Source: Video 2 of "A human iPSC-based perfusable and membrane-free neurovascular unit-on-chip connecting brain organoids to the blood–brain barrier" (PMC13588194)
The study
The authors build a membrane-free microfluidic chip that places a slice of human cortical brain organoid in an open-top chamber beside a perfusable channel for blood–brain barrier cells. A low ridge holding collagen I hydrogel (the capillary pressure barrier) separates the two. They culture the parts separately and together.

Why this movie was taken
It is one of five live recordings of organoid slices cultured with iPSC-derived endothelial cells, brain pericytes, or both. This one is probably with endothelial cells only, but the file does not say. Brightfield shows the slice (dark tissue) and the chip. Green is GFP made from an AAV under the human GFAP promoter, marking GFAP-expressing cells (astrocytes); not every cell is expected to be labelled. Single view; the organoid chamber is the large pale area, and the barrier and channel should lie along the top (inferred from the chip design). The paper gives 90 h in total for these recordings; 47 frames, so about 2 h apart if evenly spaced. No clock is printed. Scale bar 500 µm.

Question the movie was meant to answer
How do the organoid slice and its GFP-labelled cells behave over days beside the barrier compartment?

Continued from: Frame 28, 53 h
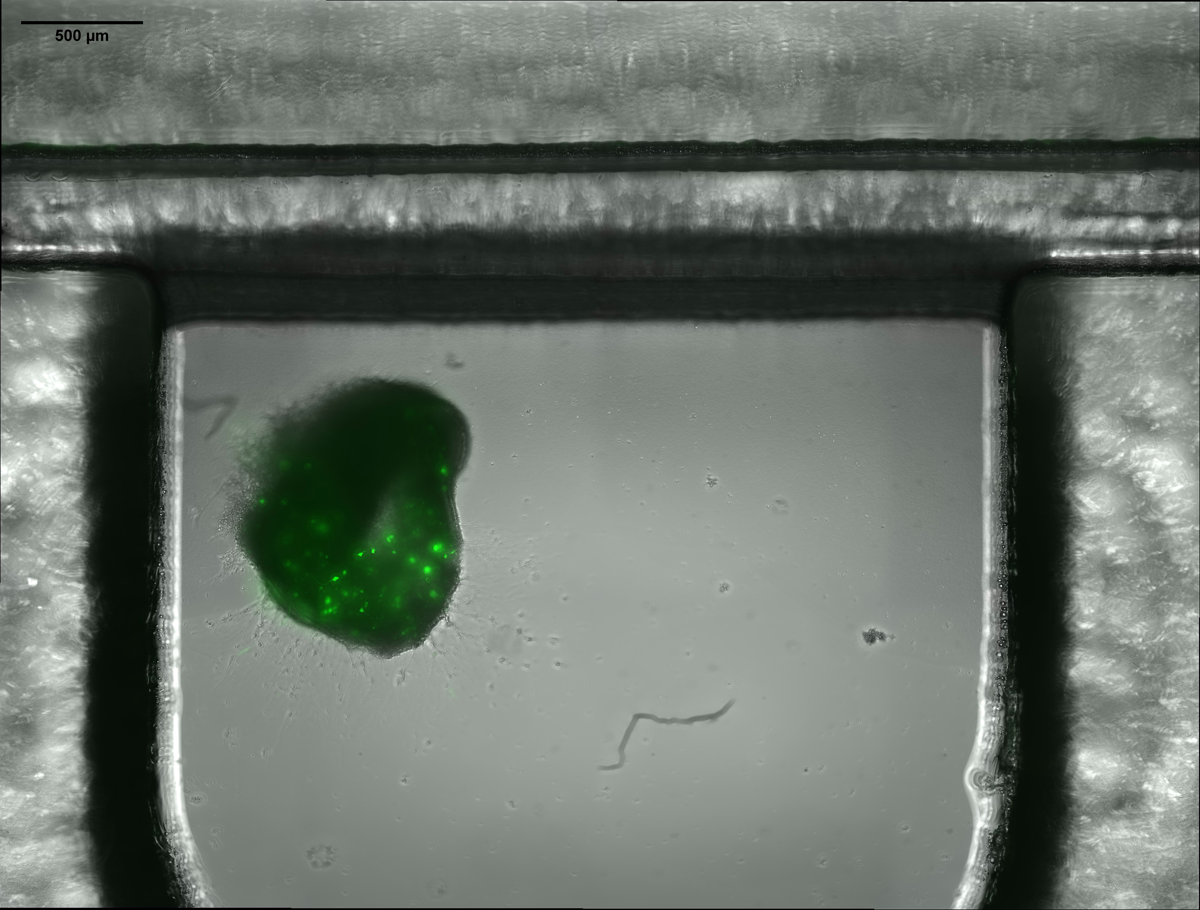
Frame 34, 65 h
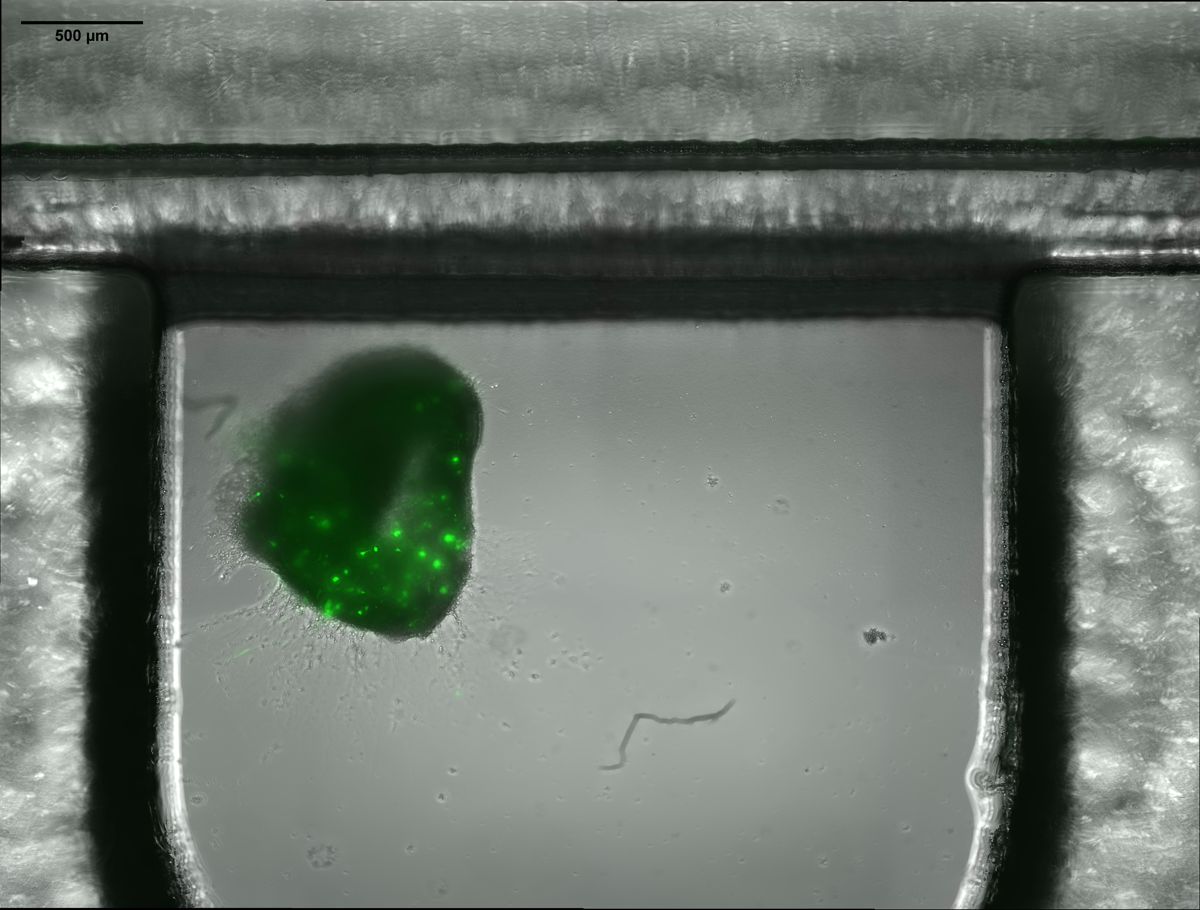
The slice is now stretching as well as shifting. Its barrier-facing lobe advances about 130 µm, faster than before, while its far end draws in about 70 µm. GFAP-reporter cells along the interior-facing side move roughly 40–90 µm toward the barrier and the chamber interior, most in the lobe, but those near the wall-side flank move only about 15–35 µm. Adhesions there probably anchor the tissue while traction under the lobe, contraction or spreading deforms the rest. The lobe is now about 110 µm from the visible barrier-side edge, without clear contact.

From about 61 h, a smooth concave arc opens between the wall-side outgrowth and the fan, the shape expected of a cell sheet or process bundle held taut between attachments. The wall-side fringe becomes a lacy, spread layer.

The fan fills with small bodies to roughly 300 µm, with sparser ones beyond, and long strands approach the chamber wall. The two outlying GFAP-reporter cells barely move in most of this interval, about 250–300 µm outside the rim. The spindle-shaped one now trails a thin reporter-filled process some 200 µm back toward the slice, as a bipolar glial cell would.

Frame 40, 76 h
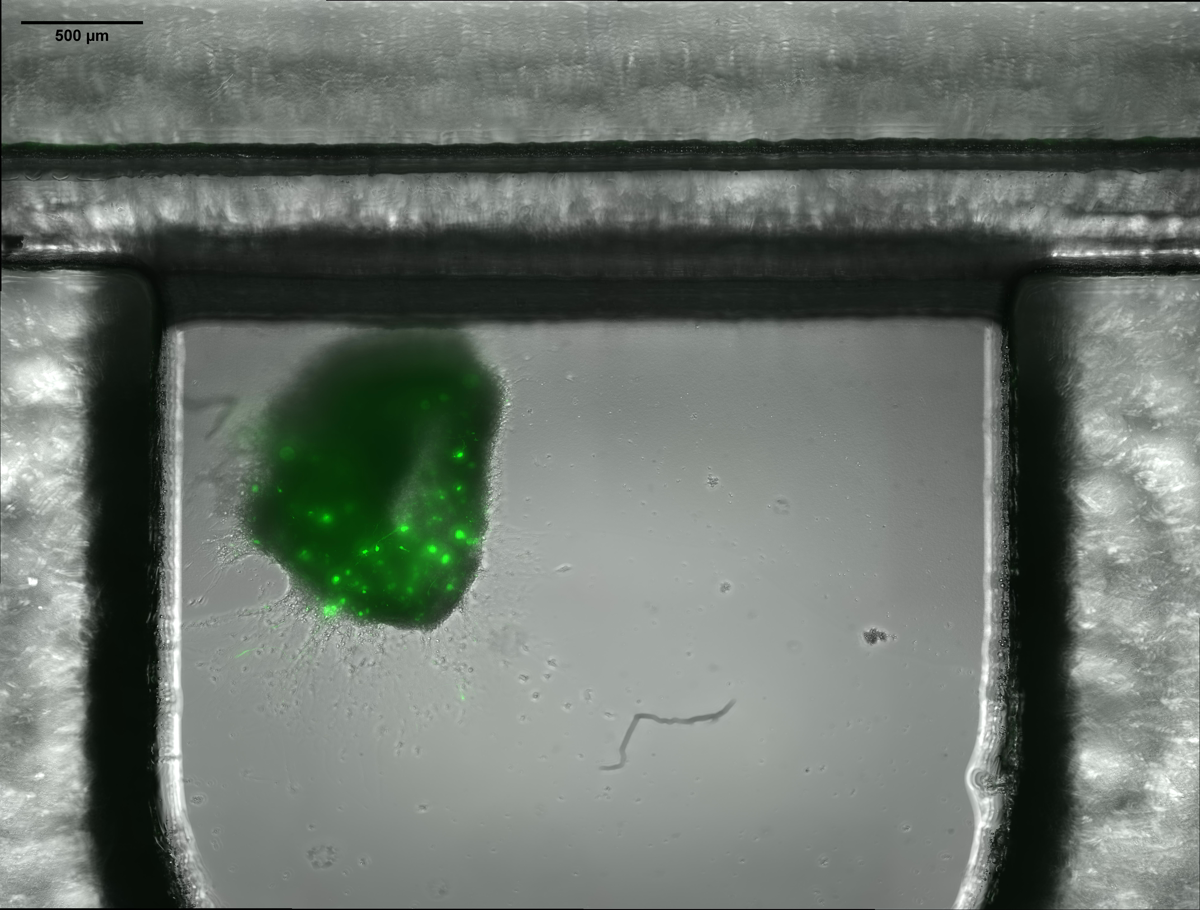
The slice has now reached the barrier side of its chamber. Its leading lobe advances about 90 µm, mostly before about 72 h, when its tip meets the visible barrier-side edge; it then broadens into a blunt front. Physical obstruction probably explains this, though the lobe is out of focus and its overlap with the edge does not prove contact with gel or vascular cells.

The tissue also spreads sideways: the interior-facing flank bulges outward by up to about 80 µm and grows a bristly fringe, probably new cells or processes attaching to the floor. GFAP-reporter cells along that side move about 25–70 µm, most near the lobe, while the bright group at the far rim stays put and cells near the wall-side flank shift little, so the tissue is still stretching around anchored regions rather than sliding as a block.

The fan thickens and spreads further even as the far end withdraws another 45 µm or so. The taut arc beside it deepens, consistent with sustained tension between attachments. The outlying spindle-shaped GFAP-reporter cell holds its place, with its trailing process now branched near the fan's base, while the separate spot shifts outward about 30 µm, probably a slowly moving cell or process.

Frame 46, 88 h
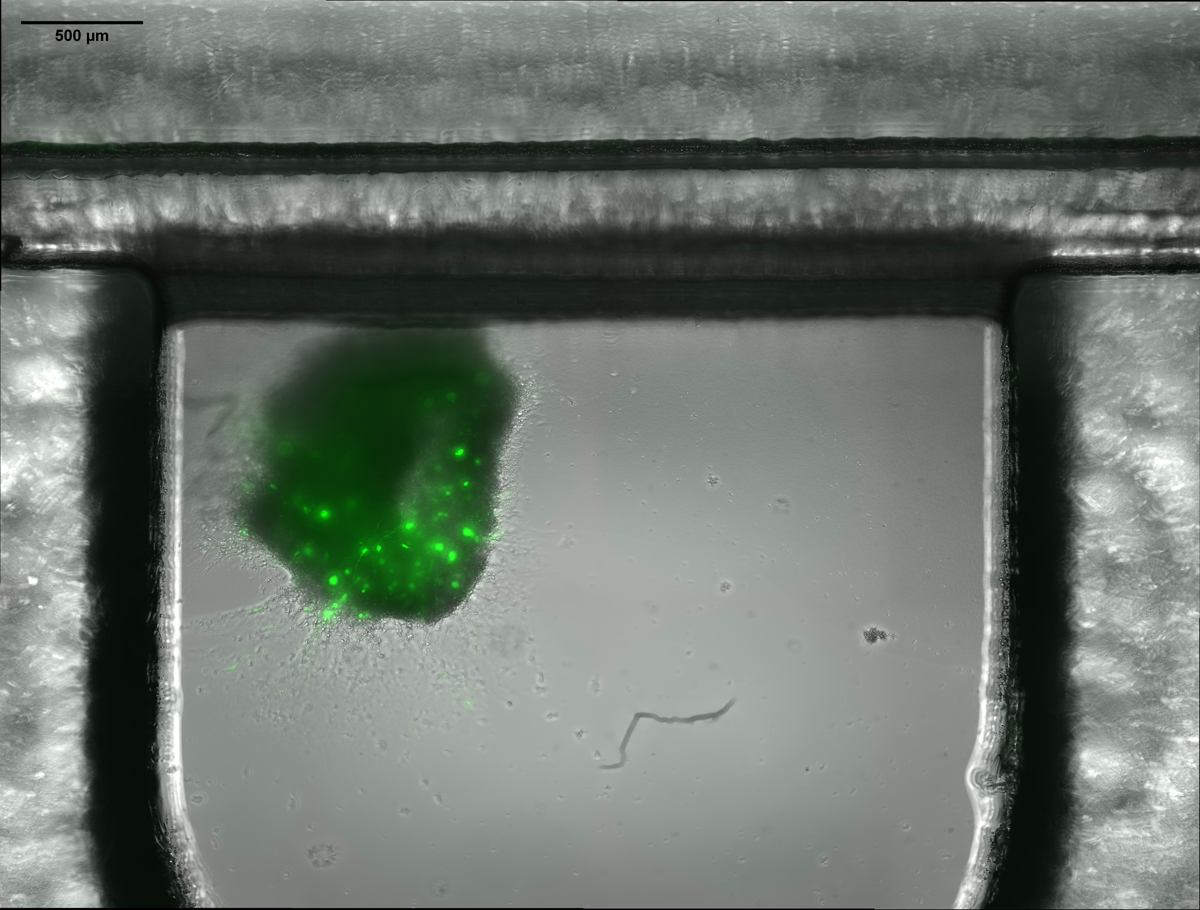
With its advance blocked, the slice now spreads along the barrier-side edge while its labelled glia reach farther into the fan. The lobe's blunt front broadens there, and the adjoining interior-facing flank moves outward steadily by about 60 µm. Traction by cells in its widening bristly fringe probably contributes, with tissue flattening against the edge; contact with gel or vascular cells remains unproven.

Deformation stays uneven: the far end withdraws only about 20 µm, while GFAP-reporter cells along the interior-facing side shift about 15–35 µm outward and others barely move.

The fan keeps filling, and GFAP-reporter spots and short processes outside the slice become about twice as numerous, although brightening GFP also brings more above detection. The outlying spindle-shaped cell, still for the previous day, moves its body roughly 80 µm farther out on its long trailing process, and the separate spot about 40 µm, which favours slow migration over fixed material. The bright group at the far rim elongates and sends reporter-filled processes some 250 µm outward.

The once-smooth arc now runs close to the rim, and its upper part becomes granular as strands cross it, so the border is being remodelled. A concave edge still frames bare floor, so its attachments have not been fully lost.

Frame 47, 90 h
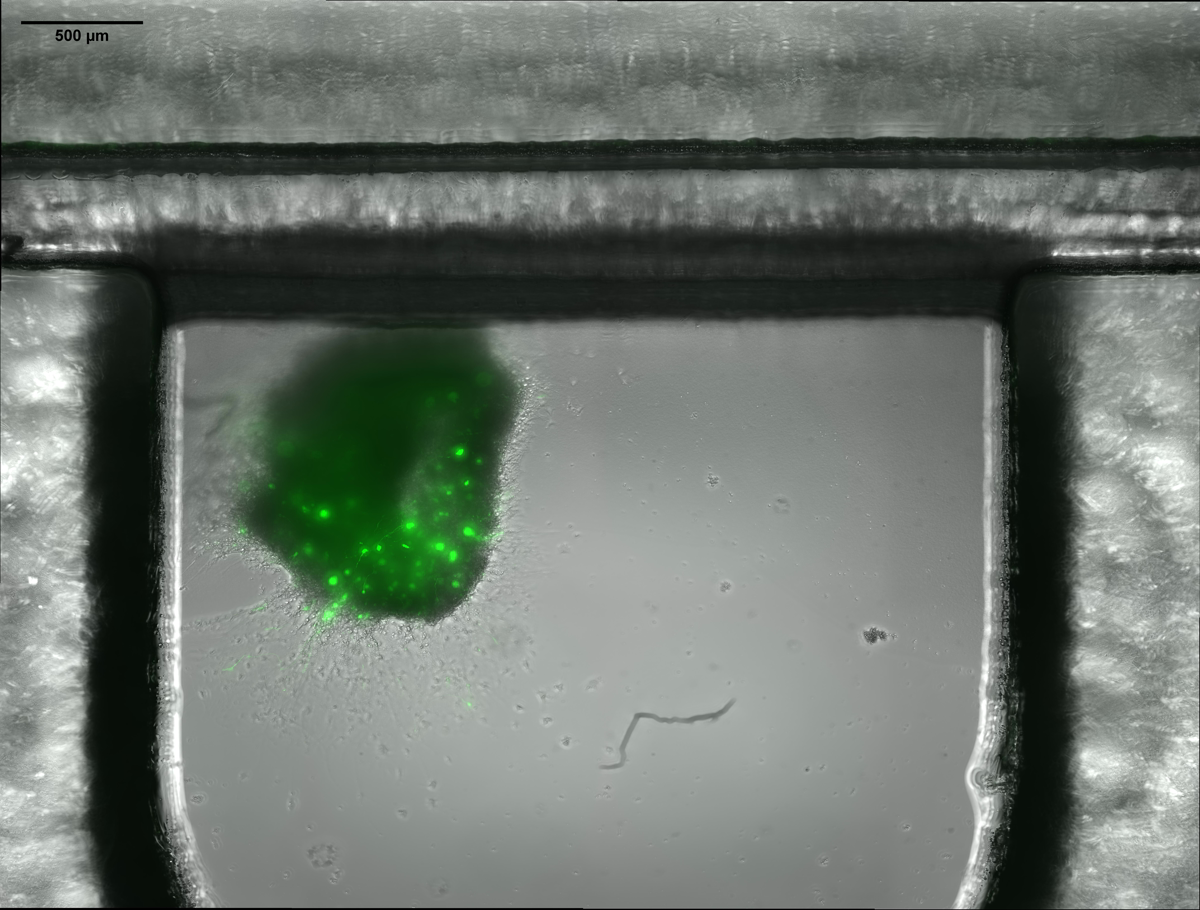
The slice holds its new shape while fine remodelling continues, so this interval is too short to show further spreading. Its rim and blunt barrier-side front stay in place within about 10 µm, and deep GFAP-reporter cells keep their positions, as expected when outward traction and tissue tension produce only slow deformation.

The clearest hints of activity are in fine processes. A reporter cell beside the interior-facing rim has a more distinct process reaching into the fringe, and the reporter-filled lines running outward from the far-rim group stand out more. The outlying spindle-shaped cell shifts about 15 µm farther out, though focus could contribute to all three. The other outlying spot barely moves.

A concave border still frames bare floor beside the fan, so the attachments there still hold.

Overall, the slice remained cohesive, sent outgrowth and some labelled cells out in several directions and reached the barrier-side edge. This movie alone cannot show whether vascular cells guided it or were contacted.

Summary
The slice is cohesive neural tissue under its own contractile tension, whose edge cells and processes attach to the floor and probably pull on it. Over the first day it rounded up while GFAP-driven GFP appeared in more cells, probably as AAV-delivered reporter accumulated; the signal went on rising to 90 h. Between 12 and 25 h cells spread from the wall-side, barrier-facing corner, and by 41 h fine strands surrounded the far end. By 65 h these formed a fan dense to about 300 µm, with sparser strands and bodies beyond, mostly without GFP, probably neurites, glial processes and migrating cells. Small reporter-negative bodies roamed the floor from about 27 h.

Meanwhile the barrier-facing lobe crossed about 400 µm, speeding up from roughly 5 µm/h at 29–41 h to over 10 µm/h by 65 h, and met the visible barrier-side edge at about 72 h. The far end withdrew too, but many labelled cells inside moved much less, so the tissue deformed rather than sliding as a block. Once blocked, it broadened along that edge, and its bristly interior-facing fringe widened. Traction and contraction are my inferred drivers; forces were not measured.

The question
The movie answers this partly. The slice stays cohesive and active for 90 h: it compacts (0–25 h), attaches and sends out processes (from about 12 h, with a fan by 53–65 h), then reaches the barrier-side edge and spreads there (72–90 h). Most GFAP-reporter cells keep their neighbours inside the tissue, but some leave. One rides out with the corner fringe by 25 h. Another, spindle-shaped, leaves the far rim at about 41 h, moves outward at roughly 14 µm/h until 51 h, pauses, and moves about 80 µm more after 76 h on a long trailing process. By 90 h many faint reporter spots and processes lie in the fan.

The movie cannot show that barrier cells caused the approach. Endothelial cells are not visible and their presence is uncertain. The companion recordings carry no condition labels, so none can be called a slice-only control; in two of them the slice ended about 190 and 580 µm short of the edge. GFAP reporter rose in all four. The lobe is blurred at the edge, so contact with gel or vascular cells is unproven.

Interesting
First, the body moves toward the barrier while its most visible fan and its clearest emigrating GFAP-reporter cells go the opposite way (41–90 h). Stronger traction beneath the lobe, or release of far-end adhesions, could explain this. I am confident of the movement, not the cause. Traction-force imaging, myosin inhibition, and slices in rotated positions with or without vascular cells would test it.

Second, bright GFAP-reporter cells remain concentrated away from the lobe, even at 90 h. This could reflect regional glial maturation, uneven AAV uptake or light lost in thick, defocused tissue. Confidence in a biological difference is low. Cleared-tissue GFAP staining alongside a constitutive AAV reporter would separate these. Because radial glia also make GFAP (PMC11660530), staining the emigrating cells for radial-glial and astrocyte markers would say which they are.

Third, a smooth concave border spans the wall-side outgrowth and fan from about 61 h, then approaches the rim and partly persists. It may be a taut cell sheet or process bundle. I am moderately confident it is under tension. Laser cutting should make it recoil, and staining for actin, GFAP and neuronal tubulin would identify it.

